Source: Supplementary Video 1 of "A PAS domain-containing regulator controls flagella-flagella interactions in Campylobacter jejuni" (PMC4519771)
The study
The authors inactivate cj1387c, a gene of previously unknown function encoding a protein with a PAS domain and a helix-turn-helix domain, in C. jejuni strain NCTC 11168. They examine the mutant by microscopy, motility and aggregation tests, and proteomics. C. jejuni is a bacterium that swims with flagella at its two poles.

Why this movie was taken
To look at live cells of the cj1387c mutant in liquid. Cells were grown overnight in Brucella broth under microaerobic conditions at 37°C and mounted directly on a slide under a coverslip. It is transmitted-light microscopy with a x100 lens; no fluorescent marker is used and the caption mentions no stain. The bacteria appear as small dark bodies on a pale blue-grey field. The methods give video capture at 15 frames per second, 320 × 240 pixels; the file is a compilation of short clips, opening on a dark frame, so playback may not be continuous or in real time. No wild-type panel is described. No clock or scale bar is visible in the two frames seen.

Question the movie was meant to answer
How are the mutant cells arranged in liquid, and do they move, and if so how?

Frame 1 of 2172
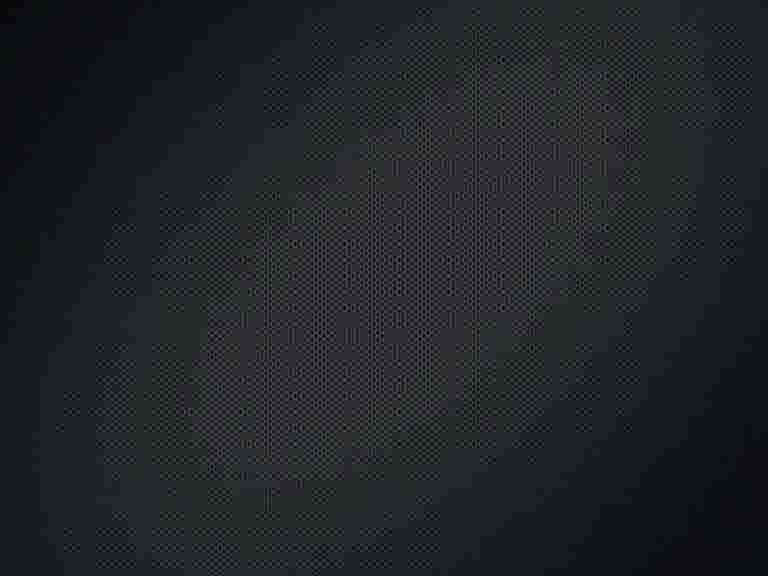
Campylobacter jejuni is a slender, usually spiral bacterium that swims by rotating a flagellum at each pole, each driven by a membrane motor powered by the flow of ions into the cell. In other work, its helical body helps it bore through viscous mucus, and its chemosensory proteins bias the motors so that cells run and reverse. The flagella also mediate adhesion: in this species they contribute to cell-to-cell clumping and biofilm formation, so swimming and aggregation share some machinery.

The cells here lack a working cj1387c. Its product pairs a PAS domain, a fold that often senses redox state, oxygen or small ligands, with a helix-turn-helix that probably binds DNA, so it is plausibly a regulator linking an internal or environmental cue to gene expression. Losing it could alter flagella, surface structures or metabolism. The movie asks whether the mutant cells live singly or in groups, and whether flagella still drive them; directed travel would have to be told apart from Brownian jiggling or drift under the coverslip.

No bacteria can be seen yet: the opening frame is a dark fade-in with no cell outlines. The arrangement and motility of the mutant therefore remain unknown at this point.

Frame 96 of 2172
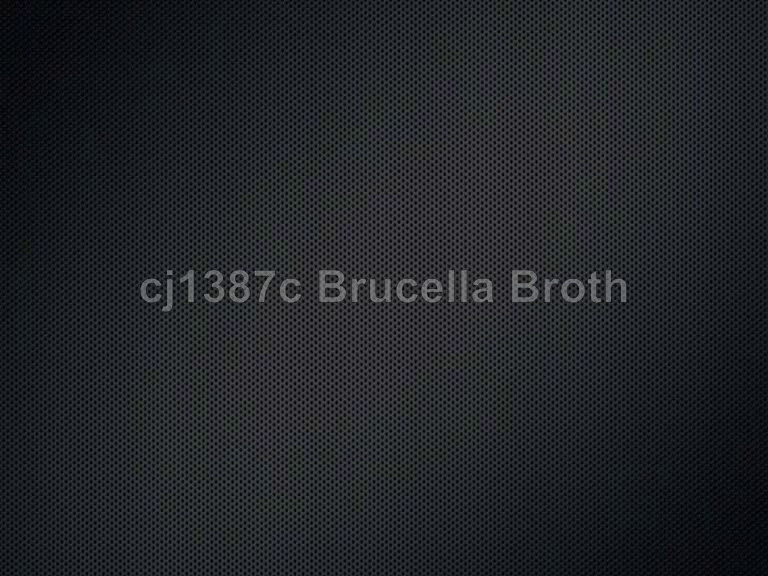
The mutant cells still have not appeared: a title card reading "cj1387c Brucella Broth" comes up and is fading by the end, so this interval shows nothing of their arrangement or movement. It does fix the condition. The cells to come are the cj1387c mutant in its growth medium, a rich peptone broth whose amino acids C. jejuni can burn as its main fuel, since this strain cannot use glucose.

That matters for reading what follows. Cells taken straight from such a broth should have respiratory energy for their flagellar motors, at least until oxygen exposure or depletion under the coverslip affects them. If they prove still, starvation would be a less likely reason, though an overnight culture may have used up part of its nutrients. If they prove clumped, the grouping would probably have formed during growth in liquid, although mounting could also bring cells together.

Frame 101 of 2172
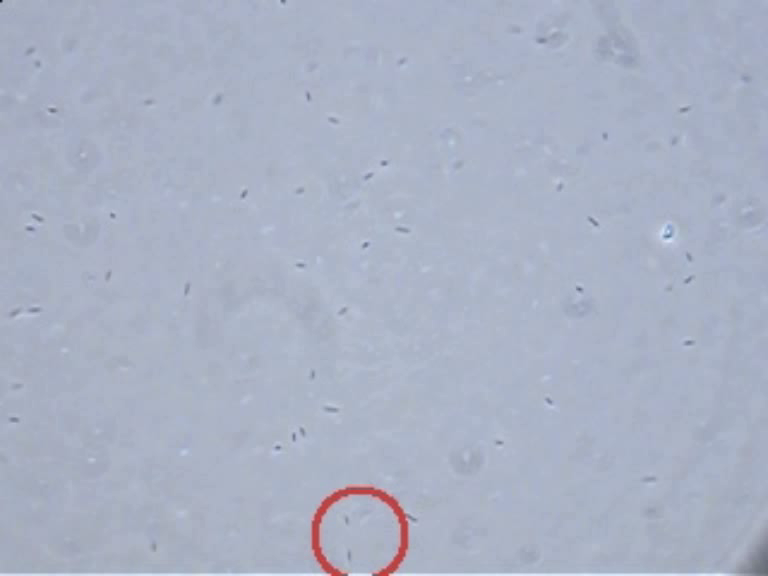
The cj1387c mutant is living mainly as separate cells here: several dozen short, dark rods lie scattered through the broth with clear liquid between most of them, and no large clump is in view. Flagella and surface sugars can hold C. jejuni cells together in other work, so this spacing suggests that adhesion between mutant cells is weak, or that they have not met often enough to stick. Without a wild-type panel, it cannot be called a defect. A few cells lie in close pairs, which could be recently divided sisters or chance neighbours.

The rods point in all directions and some are sharp while others are blurred, so the cells probably occupy different depths, free in the liquid rather than all settled on the glass. The spiral shape is not resolved at this video resolution. The authors have circled two cells, probably to follow them, but this first view of the cells cannot yet show whether any swim.

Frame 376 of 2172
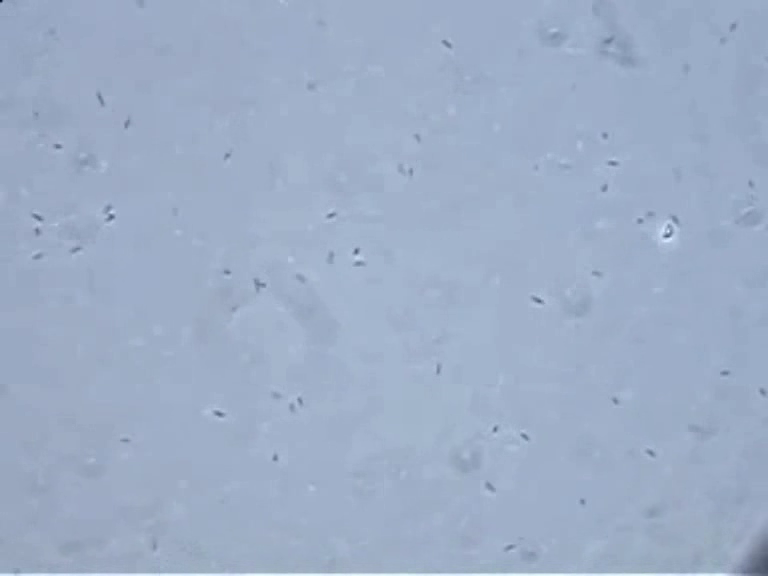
The two circled mutant cells swim off together as one linked unit, so joined cells as well as single ones are motile. Once the opening still is released, the pair heads away from the lower edge of the field with one rod leading the other end to end, covers about 15 cell lengths in some 30 frames and begins to curve, before being lost among other rods. The distance between the two rods stays close to three cell lengths all the way, while neighbours move in other directions or stay put. A uniform current or Brownian motion would not carry two separate cells like that, so flagella probably drive a physically joined pair. What spans the gap is not visible: a pale or out-of-focus cell between them, or interlocked flagella, would both fit.

Most other cells are single and also change place independently, while a rod near the left edge keeps its position and angle, probably stuck to the glass. Below the centre, two rods side by side next to a small fixed cell turn together through much of the interval, so some contacts last, although many others are passing encounters. Runs and reversals of single cells remain unclear.

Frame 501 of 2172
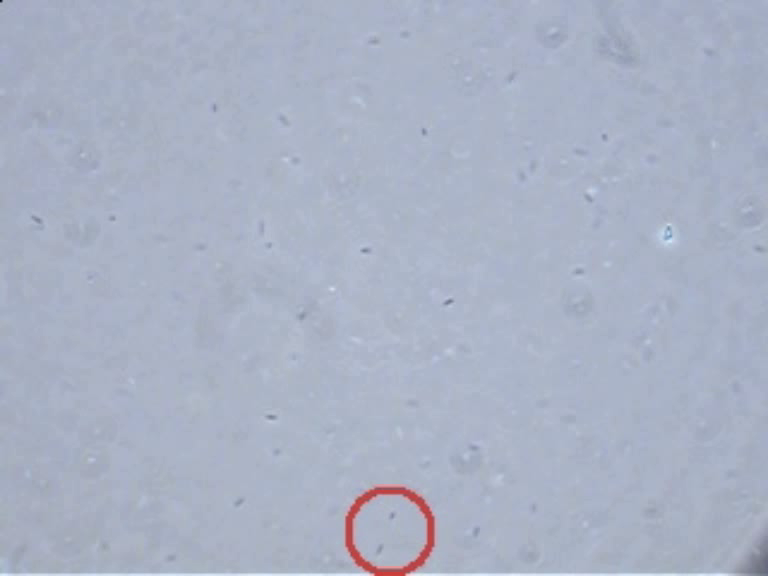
A second kind of evidence for joined swimmers appears before the cut: two mutant rods about three cell lengths apart travel to the right end to end, covering eight or nine cell lengths with their spacing unchanged (frames 441–477). That is the same wide spacing as the first circled pair had, so it may be that pair returning or another chain built the same way; an unseen middle cell or entangled flagella could hold it. Most other cells keep moving as individuals, while the rod near the left edge and a small dark cell below the centre stay fixed, so a moving stage cannot explain the travel.

Near that small cell, two rods stay side by side up to the cut, turning together through many angles while hardly leaving the spot. They are probably stuck to each other; recently divided sisters would more often lie end to end. Elsewhere, three or four cells meet in a tight knot at the upper right, so contacts still form.

A new clip of the same field then opens with two cells circled, again about three cell lengths apart. Nothing moves, because a still is being held, and the fainter cells may only reflect exposure or focus.

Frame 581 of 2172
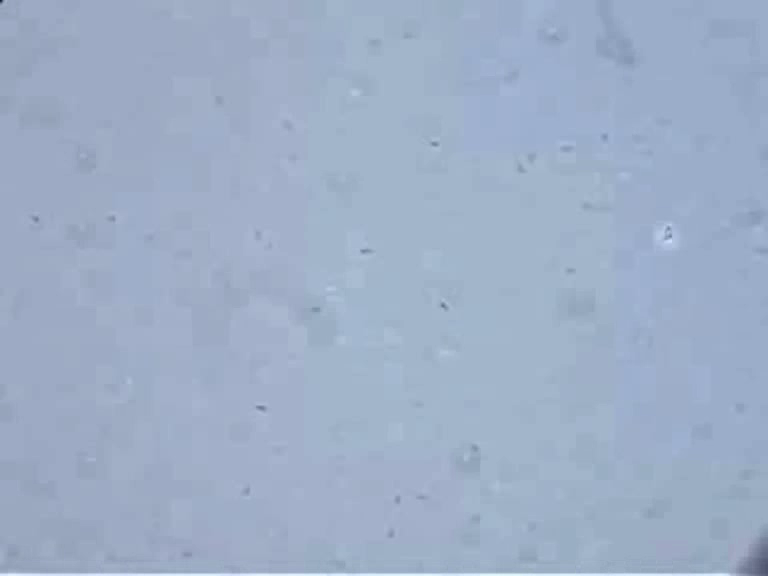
The newly circled mutant pair moves off as a unit the moment the still is released: both rods have shifted about three cell lengths in the same direction, away from the lower edge, with the distance between them still about three cell lengths. The circle is gone, so they are identified by position. Two separate swimmers would rarely match like that; a physical link, such as an unseen cell between them or entangled flagella, explains it best, although one step cannot exclude a local current, especially as several neighbours also moved upward.

Other rods shift differently or turn in place, as swimming, Brownian motion or tethering could produce over so short a time, while a few stay fixed, probably attached to the glass. The moving clip picks up directly from the still, so the small displacements reflect the few frames elapsed and not weak swimming. In other work, C. jejuni swims at about 25 µm per second in broth [PMC7332011], many body lengths each second.

A third rod now lies near the upper member of the pair, having arrived or come into focus. Cells still live mainly singly.

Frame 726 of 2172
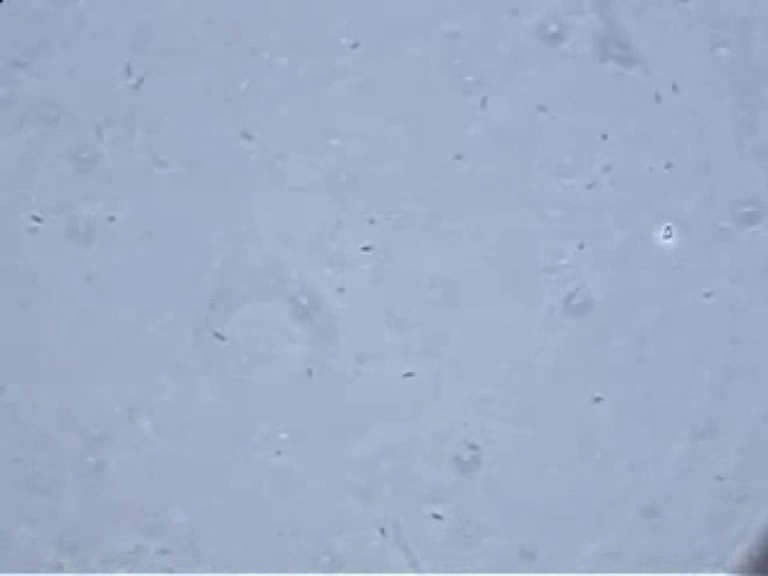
The circled mutant pair swims a long, smooth arc, the strongest sign so far of active, flagellar propulsion. It goes up, bends left and then heads down to the left, an anticlockwise turn as viewed, and covers about 30 cell lengths in some 50 frames (581–629). Throughout, the rods stay roughly end to end about three cell lengths apart, and the line through them swings round with the path. Brownian motion would not give such a directed arc, and a current would not carry this pair alone while neighbours go elsewhere. The two cells are therefore almost certainly coupled, though what joins them cannot be seen. In E. coli, swimming in curves is typical close to a surface [PMC4438609], which may apply here.

Free single cells are also replaced at nearly every view without a common direction, most likely by swimming, with movement in and out of focus adding to the turnover. A few cells stay put, including the rod and small cell near the left edge, a central rod and a small upper-right cell, so some are probably attached to the glass. Other rods appear beside the central rod at one view and are gone by the next, and no clump grows.

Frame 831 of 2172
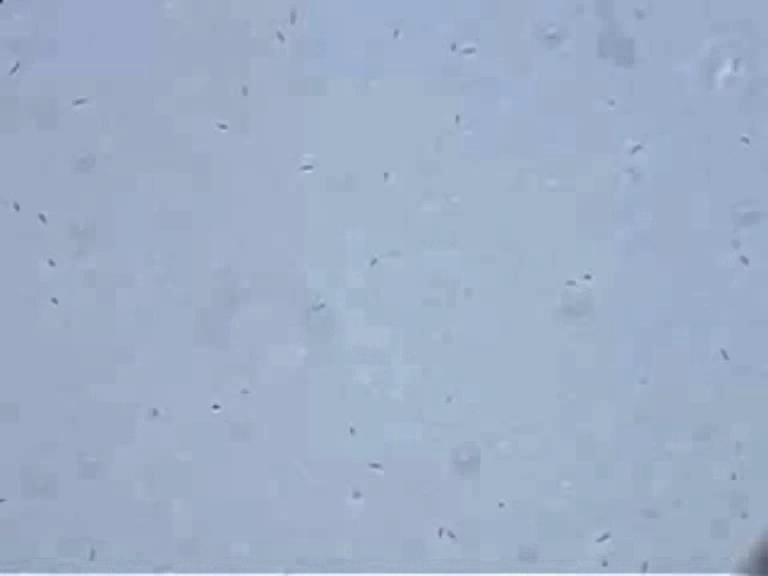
The mutant cells are captured only just after a new clip's hold, so they show short, independent displacements rather than full swimming paths. The earlier anchored rods are absent, so this is probably another area or time. Most cells can be matched to their place in the still; many near the left edge and top have barely moved, while others have shifted about one body length, some down, some left, some up. These differing directions argue against a single current, but swimming, Brownian motion and tethering could all contribute over so few frames.

The newly circled pair near the right edge begins as two roughly end-to-end rods, about two cell lengths from centre to centre, as recently divided sisters might lie. A sharp rod and a blurred one now lie close by, most likely the same pair displaced together and tilted in depth. Several other pairs also keep their spacing, but too briefly to establish adhesion. Most cells remain separate.

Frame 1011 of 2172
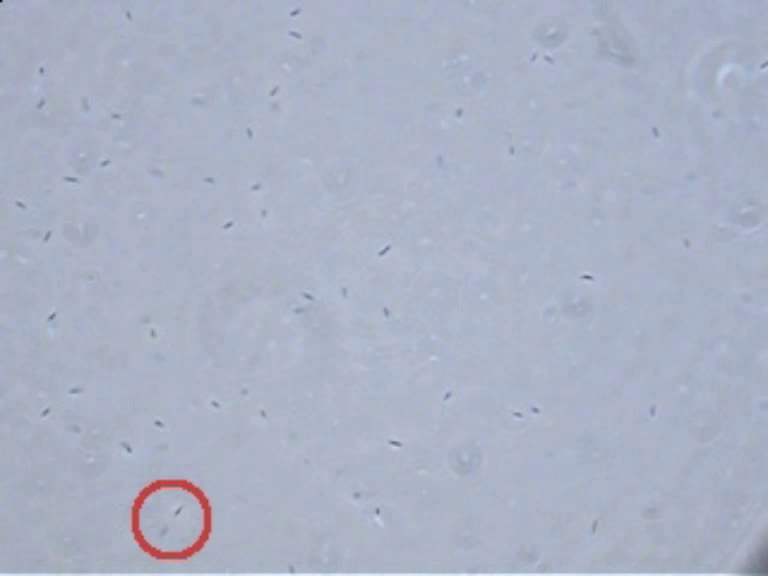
The circled mutant pair swims away along the line of its own axis. It runs straight up for some 30 frames, curves left and leaves the field by its upper edge near frame 881, after about 20 cell lengths. The two rods stay end to end at a steady two cell lengths between centres, so they travel as one body; daughters still joined after division would do this, and entangled polar flagella could too. Other rods are rearranged without a shared direction, so a current is an unlikely cause.

A much longer, thin, straight cell, about three times a normal rod, is in the lower half from about frame 897 until the cut. It turns steadily anticlockwise through well over half a turn while travelling four or five of its own lengths and never bends visibly, as a single filament or firmly joined daughters would. Slow swimming fits, with Brownian rotation possible for part of it. One example cannot implicate cj1387c.

One small dark cell in the lower left keeps its place while rods come and go around it, so it is probably stuck to the glass, and two or three cells near the top stay close together for several views. No large clump forms. A new clip then opens with another close pair circled. Because some faint spots recur across clips, a few apparent anchored small cells may be optical dirt.

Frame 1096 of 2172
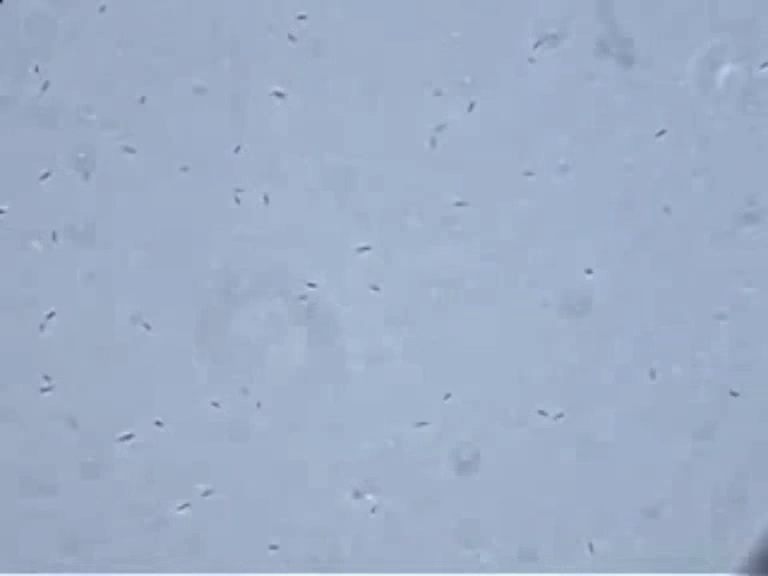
The mutant cells again show short, independent displacements soon after a hold, but some close pairs travel together. The circled cells have both moved about two body lengths up and to the right, keeping a similar spacing. Another pair, below and right of centre, has shifted right with its spacing kept, while a single rod near the middle has moved left and others mostly turned or tilted in place. One current would not produce such mixed directions. Three rods in the lower half keep their place and angle, so they are probably attached to the glass.

Paired travel most likely means daughters still joined after division, or two cells held together by their flagella or surfaces, as with the circled pairs followed earlier. For the uncircled pair, with only one step to judge from, local flow remains an alternative, and for most single cells this interval is too short to separate swimming from Brownian motion. Two rods near the left edge now lie close together, but no larger clump forms.

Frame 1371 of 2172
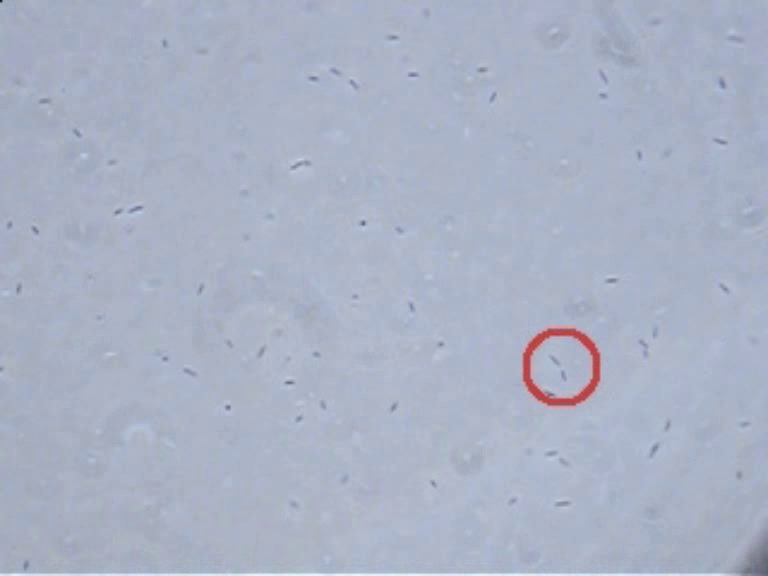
The circled mutant pair stays joined for about 140 frames while it wheels round and round. Its two rods keep end to end, 26–29 pixels or about two and a half cell lengths between centres, as the line through them turns through more than two full rotations, clockwise as viewed, and the pair as a whole advances only about eleven cell lengths (1097–1237). Unconnected cells could not hold that formation, so this is a linked pair. Turning rather than running suggests that its flagella do not push along one line, or that glass nearby bends its path; Brownian rotation alone would rarely keep one direction so long.

Free single cells are still turning over in mixed directions, most likely by swimming. The small dark cell right of centre keeps its position but changes angle, probably tethered at one point and pivoting, and three rods in the lower half stay fixed nearly throughout. A tight knot of two or three cells appears just before the cut.

The next clip opens with another close pair circled, its cells roughly end to end at a slight angle. Other pairs in this view also lie end to end, as daughters that divide across their length would before separating, but alignment in one still can also arise by chance.

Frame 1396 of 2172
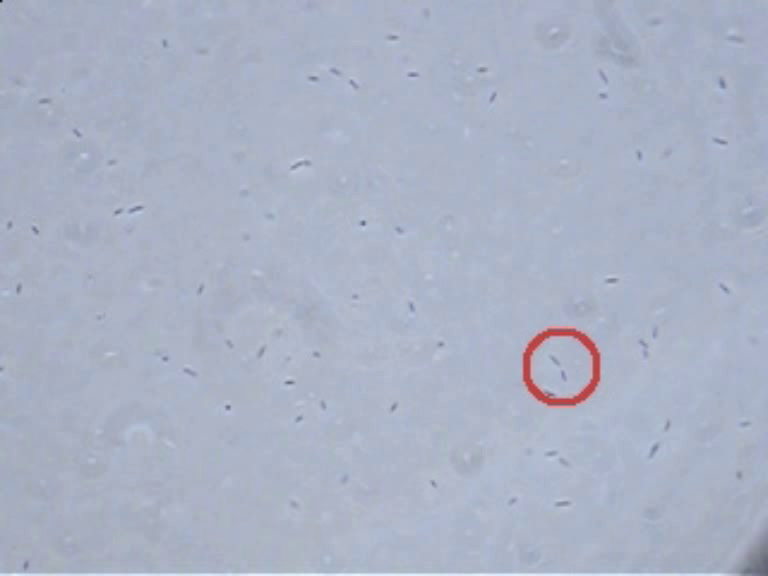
The mutant cells show no movement over this interval: every rod, including the circled pair, keeps the same place, angle and sharpness. If playback is near real time, even dead cells suspended in broth should jiggle and turn visibly over this span. So many cells at different depths all being perfectly still therefore means the still is being held, not that the flagellar motors have stopped.

The hold speaks only to arrangement. Most cells are single, but several pairs lie end to end, some in a line and some bent where they meet, and three rods near the top form a loose, staggered row. Division across the cell's length could leave daughters like this, probably joined or only just parted; whether these pairs are linked depends on whether they travel together once motion resumes. A few cells look like round dots, which may be rods seen end-on or coccoid forms, which C. jejuni adopts in ageing or oxygen-stressed cultures in other work.

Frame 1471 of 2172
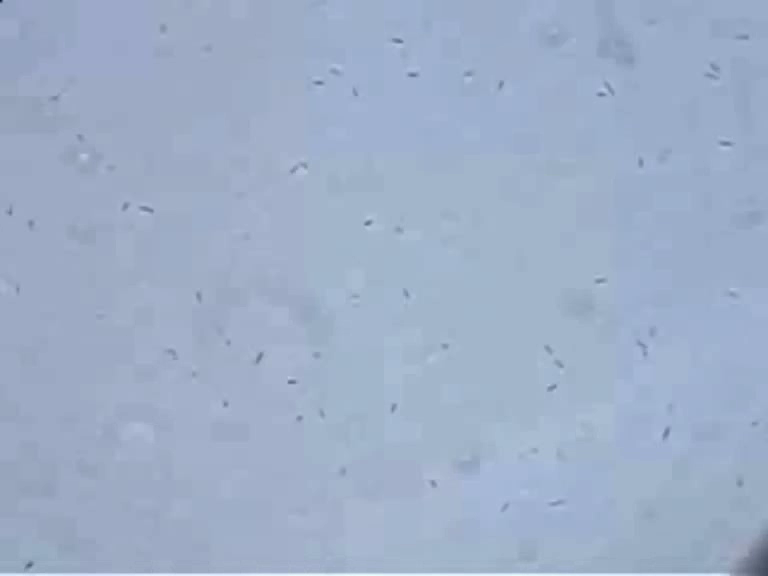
Some end-to-end mutant cells now behave as linked pairs, which favours daughters not yet fully separated. With motion resumed, the formerly circled pair has shifted about one body length up and to the left, keeping its spacing while straightening its bend, whereas the third rod just below it turned and moved the other way. Another pair, left of centre at the top, stays in contact as its bend sharpens, and a bent pair near the right edge also stays joined. Such hinging would fit a thin remaining bridge at the division site, though tangled polar flagella could also hold cells together. The pair further left has instead opened its gap, so not every pair is linked.

Most other cells have moved a body length or less in mixed directions, or tilted out of focus. Brownian motion could explain this, so swimming is not shown here. The central dot now shows as a short rod, so it was probably a rod seen end-on rather than a coccoid cell.

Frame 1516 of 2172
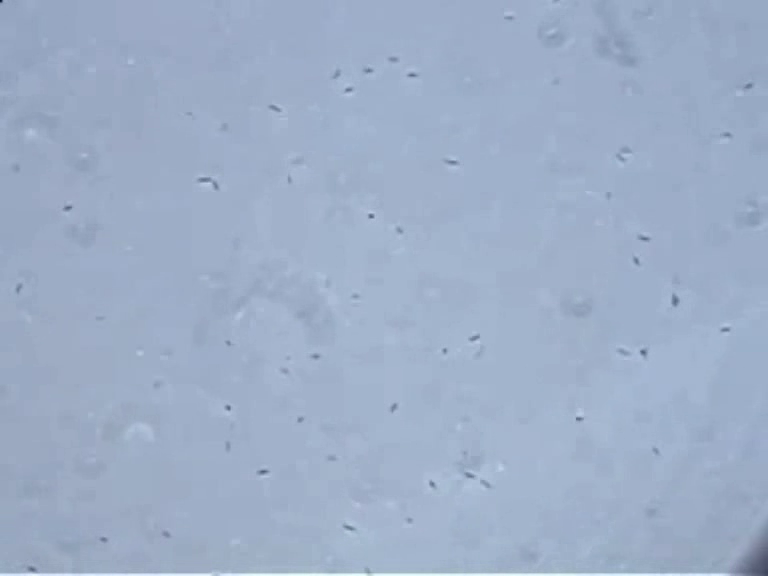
The formerly circled mutant pair gives a clear swimming path. It travels up and left, curves round, then heads down and slightly right, half of an anticlockwise circuit, covering a little over twenty cell lengths in about 45 frames. The two rods can be followed at every step and keep nearly the same spacing, about one and a half cell lengths between centres, while the pair bends and straightens at its junction. Brownian motion would not produce such a smooth arc. The bent pair left of centre at the top instead goes steadily left, keeping its bend, while another bent pair near the right edge stays nearly in place and flexes. No single current explains all three, though local flow could carry the leftward pair.

These pairs probably are unseparated daughters whose outer flagella drive them; thrust off the axis of a bent body, or drag from nearby glass, could curve the path. The right-hand pair shows a gap at the end, so separation or tilt remains open. Several rods stay fixed, probably attached, and one near the centre turns end-on. Other nearby cells meet only briefly, and no clump grows.

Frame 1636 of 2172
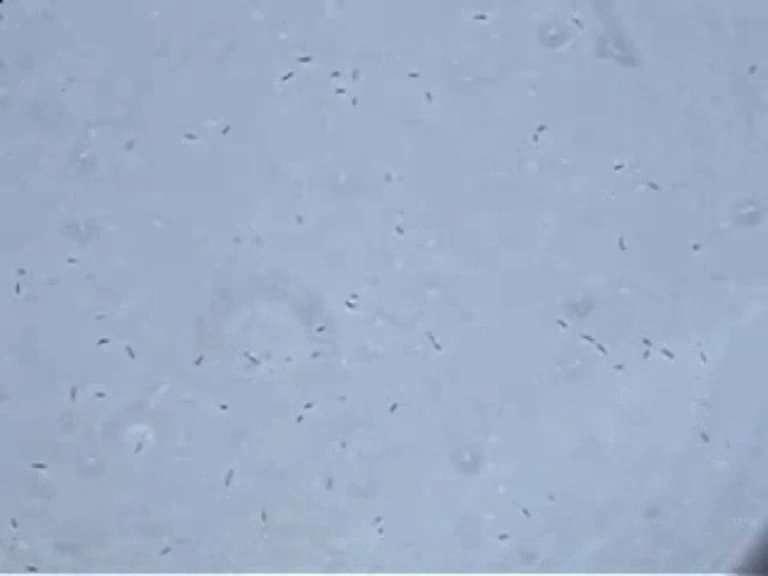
The mutant pair whose curved path began earlier keeps swimming and closes the circle: it runs to the right, climbs, turns left and comes down again, then goes round almost the same loop a second time. By frame 1633 it has completed about two anticlockwise circuits, each roughly a dozen cell lengths across, without its two rods parting. Such persistent circling can come only from sustained propulsion, since flow would carry neighbours too and Brownian motion would not repeat a loop. In E. coli, swimming close to a wall bends paths into circles [PMC4438609], so this pair is probably swimming near the slide or coverslip; a bent body could add to it. It does not slow visibly, so any oxygen or energy stress under the coverslip has not stopped it.

Other free rods take new places without a shared direction, while rods such as the one below centre keep both place and angle, probably stuck to the glass. The bent pair near the right edge stays almost in place, flexing from a tight arch to an open angle. Its earlier gap closes again, so that was probably tilt or hinging rather than separation. One to three other rods lie beside it in changing arrangements, and the circling pair ends up close by, yet no growing cluster forms. Without a wild type, the frequency of pairs cannot be tied to cj1387c.

